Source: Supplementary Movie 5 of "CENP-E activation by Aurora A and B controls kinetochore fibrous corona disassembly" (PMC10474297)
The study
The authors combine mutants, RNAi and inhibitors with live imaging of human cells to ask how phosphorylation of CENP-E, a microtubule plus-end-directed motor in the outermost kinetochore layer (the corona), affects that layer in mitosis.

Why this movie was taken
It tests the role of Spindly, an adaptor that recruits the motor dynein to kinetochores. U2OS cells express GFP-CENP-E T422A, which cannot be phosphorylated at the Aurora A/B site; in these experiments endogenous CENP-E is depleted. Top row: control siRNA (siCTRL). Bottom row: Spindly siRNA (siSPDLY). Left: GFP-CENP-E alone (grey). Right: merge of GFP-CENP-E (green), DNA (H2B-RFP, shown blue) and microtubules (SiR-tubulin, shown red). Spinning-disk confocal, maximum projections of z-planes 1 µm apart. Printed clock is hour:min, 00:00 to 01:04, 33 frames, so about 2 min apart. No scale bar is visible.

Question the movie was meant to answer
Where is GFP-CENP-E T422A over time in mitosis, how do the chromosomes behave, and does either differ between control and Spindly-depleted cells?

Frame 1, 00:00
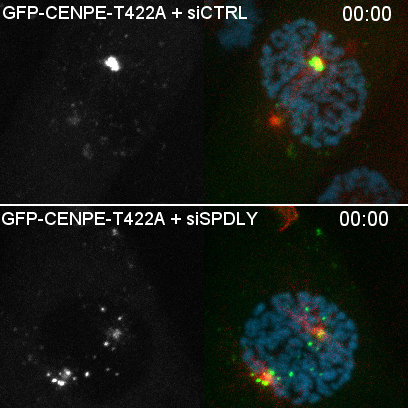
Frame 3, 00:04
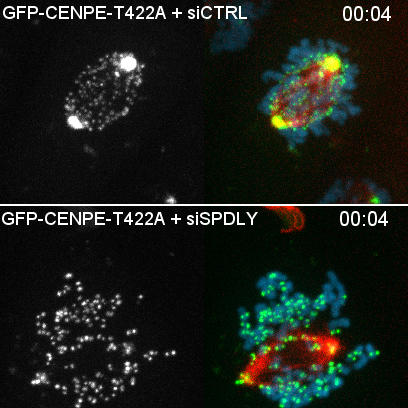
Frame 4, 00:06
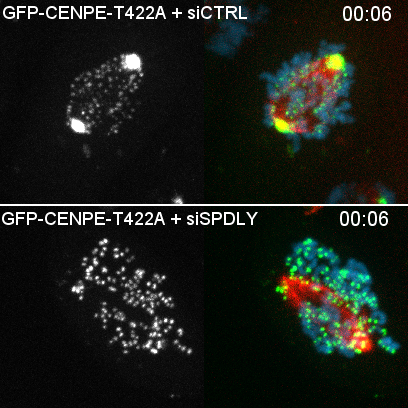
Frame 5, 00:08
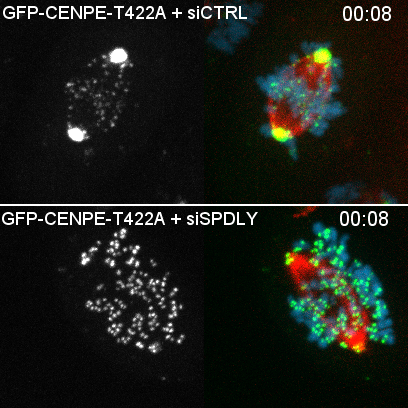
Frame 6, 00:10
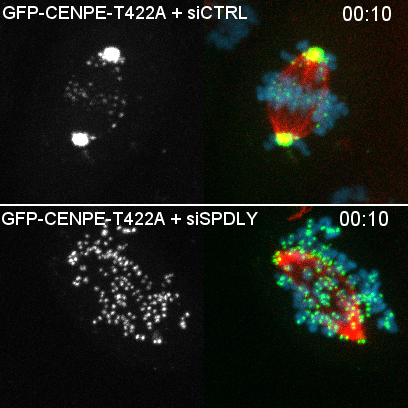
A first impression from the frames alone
Second pole fills with CENP-E T422A while kinetochores are still only starting to load, so the polar pool may not all come from kinetochores. Seen: at 00:00 one control centrosome carries an intense GFP-CENP-E mass and the other almost none. By 00:02 the empty one is bright, and by 00:04 both are saturated, while kinetochore dots never become bright. The Spindly-depleted cell has small puncta at both centrosomes and no such masses. Established: dynein strips corona proteins from kinetochores to poles. Inference: a large pole signal before any kinetochore peak could be direct Spindly-dependent delivery of cytoplasmic or pre-existing CENP-E, or transfer from the first centrosome, rather than stripping alone. Stripping faster than 2 min is the main alternative. The prophase mass, made before kinetochores are exposed, also needs a source other than stripping in this mitosis.

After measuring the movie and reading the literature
Mutant CENP-E gathers at one centrosome before prometaphase
In two of three dividing cells caught before the protein loads on chromosomes, CENP-E that cannot be phosphorylated was already clumped mainly at one centrosome; the other pole then filled as chromosomes loaded and shed the protein, which fits the known shedding, while the source of the early clump is untested.

What cannot be shown comes first: no test here separates kinetochore-derived from directly delivered CENP-E at the pole, and none identifies the source of the prophase mass. Photoconversion, blocked kinetochore loading and unsaturated imaging from G2 are all missing.

Dynein carries non-phosphorylatable CENP-E from kinetochores to spindle poles. The first reader saw one control centrosome loaded before nuclear envelope breakdown and the other filling within a frame or two, and asked whether kinetochores can be the only source.

The asymmetry is real: at 00:00 one centrosome holds at least ten times the signal of the other, and the second then climbs steeply to 00:02 and more slowly to 00:08. The kinetochore half needs correcting. Non-polar signal is already 91% of its peak at 00:02. The reader is right that the pole fills while this signal is still rising, in Movie 5 and through all 90 s of Movie 3. The movie's contrast exaggerates the speed: Fig. 3a, apparently the same cell, shows only a faint streak at the second pole at 00:02.

In Movie 3, at 10 s intervals, the second pole grows about fourfold as kinetochores load, and receives one marked comet. Published comet speed makes stripping within 2 min feasible. Spindly RNAi stops polar growth, although it would also stop delivery that bypasses kinetochores. The first mass does not shrink, which argues against transfer, within the limit of saturation. Stripping alongside loading remains the likeliest main source.

The prophase mass is a separate matter. A one-sided mass opens three of four unperturbed T422A movies (1, 3 and 5; Movie 8's cell has two equal dots). Movie 3 begins with kinetochores already loading, so strictly the count is two of three. Supplementary Fig. 1d looks two-sided. The Movie 1 wild-type cell has no such mass, and a focus appears in one wild-type cell with Aurora A inhibited. Against T422 specificity, wild-type cells given a CENP-E inhibitor also carry signal at both prophase centrosomes. Spindly-depleted T422A cells have scattered puncta there (3 of 3), so loss of Spindly does not abolish the early pool; a role in compaction is only suggested.

The paper pictures the mass but, in passages read, dates accumulation after breakdown. The nearest precedent is endogenous CENP-E around G2 centrosomes, dispersed by prophase (PMC7979751). What is left as new is persistence into prophase, mostly on one side, in a few cells of an overexpressing mutant line. Failed dispersal, an aggregate, or carry-over from the previous mitosis would all look the same here.

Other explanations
For the second pole: (a) direct Spindly-dependent delivery of cytoplasmic CENP-E, about 25% as main source: not excluded by any data here; a corona-binding mutant fragment still reaches poles, possibly by centrosome binding (PMC7617963). (b) Transfer from the first centrosome, about 5%: first mass grows in area (93 to 164 saturated pixels; 560 to 629 in Movie 3); clipping prevents exclusion.
For the prophase mass (besides the G2 pool, 30%): (c) overexpressed-protein aggregate gathered at a centrosome, about 30%: GFP rods or bodies occur in WT and T422A cells, and a bright punctum in a Spindly-depleted cell. (d) Carry-over from a previous mitosis to one older centrosome, about 15%: would explain one-sidedness; no movie spans two divisions. (e) Early stripping before visible breakdown, about 15%: little non-polar signal at 00:00 (8k). (f) Other or mixed, about 10%.
Display artefact: does not explain the asymmetry (kept in Fig. 3a) but does explain the look of two full poles by 00:04.

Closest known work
Nearest: PMC7979751 (passages opened): endogenous CENP-E surrounds centrosomes in late S/G2 of RPE-1 cells and is dispersed by prophase. Same: a centrosomal pool independent of kinetochores. Left as new: the T422A protein is still at a centrosome in prophase, mostly at one of two, in 2 of 3 cells.
PMC10474297 (source, passages opened): stripping comets and Spindly dependence; pictures the mass.
PMC7617963 (passages opened): inhibited CENP-E and a motorless fragment gather at mitotic poles through dynein and Spindly; corona-binding mutants still polar. Differs: no pre-breakdown timing in the passages read.
Not opened, seen in searches only: PMC10711656, PMC10630089, PMC7199848.

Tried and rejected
"Pole fills before kinetochores load": non-polar signal is 91% of peak at 00:02. Transfer as main source. "No prophase centrosomal signal without Spindly": puncta present in 3 of 3 Spindly-depleted T422A cells (main movie and two in Movie 9). My first draft's statement that kinetochores lead the second pole in Movie 3 is withdrawn: both are present at its first frame and rise together. Mass balance abandoned (saturation, unknown scaling). Later siSPDLY pole windows rejected. Neighbouring cell with a bright spot at frame 3 not scored because cut by the panel edge. Movie 2 not examined: the tool reported the limit. One search for one-sided prophase accumulation found nothing close, which is weak evidence.

